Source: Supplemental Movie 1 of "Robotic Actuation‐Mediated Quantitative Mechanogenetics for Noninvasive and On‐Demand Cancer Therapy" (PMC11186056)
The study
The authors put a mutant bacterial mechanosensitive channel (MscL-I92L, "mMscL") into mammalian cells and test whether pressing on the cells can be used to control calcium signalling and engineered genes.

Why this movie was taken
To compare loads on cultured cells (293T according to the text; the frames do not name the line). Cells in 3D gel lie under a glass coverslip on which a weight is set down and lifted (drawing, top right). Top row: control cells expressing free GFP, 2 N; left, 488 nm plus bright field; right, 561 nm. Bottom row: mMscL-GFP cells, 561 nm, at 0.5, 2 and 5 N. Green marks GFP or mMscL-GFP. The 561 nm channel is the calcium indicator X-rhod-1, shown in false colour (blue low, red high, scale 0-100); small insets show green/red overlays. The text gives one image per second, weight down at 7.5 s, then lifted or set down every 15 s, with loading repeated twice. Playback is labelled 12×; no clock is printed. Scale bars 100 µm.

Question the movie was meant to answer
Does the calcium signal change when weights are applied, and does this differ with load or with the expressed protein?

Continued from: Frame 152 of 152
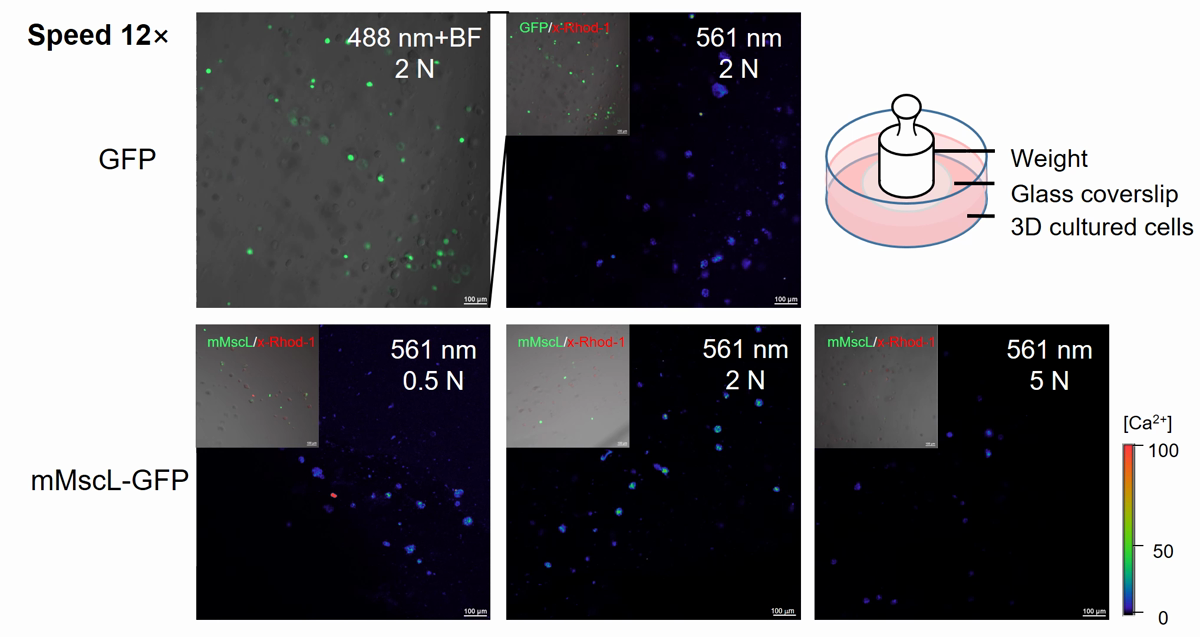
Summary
MMscL should turn membrane tension into Ca2+ entry: stretch opens the pore, Ca2+ runs down its steep gradient, and X-rhod-1 brightens until pumps clear the load. The compressed cells do not show this chain. In the 2 N mMscL dish they look stretched in frame 6, as the gel moves, but are round by frame 11 with X-rhod-1 within about a tenth of its earlier level. Free-GFP cells recover from their jolt (frame 15) by frame 21, and 0.5 N cells barely change.

Much of the movie is replay. The 5 N and free-GFP panels restart about every 20 frames (frame 61 is identical to frame 1) and the 2 N mMscL panel after 77; 0.5 N probably repeats every 32. The evidence is therefore one pass per dish: about 13 distinct images at 5 N and for the control, 20 at 0.5 N and 50 at 2 N. Late frames add no loadings, so they say nothing about cumulative damage. Real times remain uncertain.

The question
The movie answers this only partly. No load gives a sustained, shared X-rhod-1 rise in the mMscL dishes, and free-GFP cells at 2 N stay level, so I see no clear dependence on load or protein. At 5 N the brightest cell runs from 33 on the scale (frame 1) to 41 (frame 6), 17 (frame 11) and about 2 (frame 20); its return at frame 21 is the restart. At 2 N an upper cell jumps from 14 to 62 between frames 21 and 24 while another falls from 49 to 7. Such opposite changes point to focus.

This is weak evidence that mMscL stayed closed. Only a few cells per dish show clear mMscL-GFP, and most of the dye-bright cells show none. Small or brief entry also remains possible, since weight timing and a focus-independent reference are missing.

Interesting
1. The 2 N cells return to round profiles after each jolt. The gel may carry them along as it moves, while membrane folds and cytoskeleton absorb strain, leaving little tension for mMscL; in neurons the cytoskeleton is thought to hinder full MscL opening [PMC5897719]. The recovery is clear; the cause is a guess. Fast z-stacks with embedded beads and a tension dye such as Flipper-TR would test it.

2. X-rhod-1 differs widely between cells before any visible disturbance, and the brightest are mostly not the mMscL-GFP cells: the one at the top of the scale at 0.5 N shows no clear mMscL-GFP. Uneven dye loading or stress is thus likelier than basal leak, although weak expression could be missed in the small overlays. Compare ratiometric Ca2+ with mMscL-GFP per cell, then remove external Ca2+.

3. Stretch has raised Ca2+ in Schwann cells expressing a different mutant, MscL-G22S, on an elastic membrane [PMC10835878]. Pulling on an attached cell may load its membrane more directly than squeezing rounded cells in gel, which is a guess. Patch clamp, hypo-osmotic shock as a positive control, and uptake of an impermeant dye under load, all in confirmed expressers, could separate closed, partly open and fully open channels.

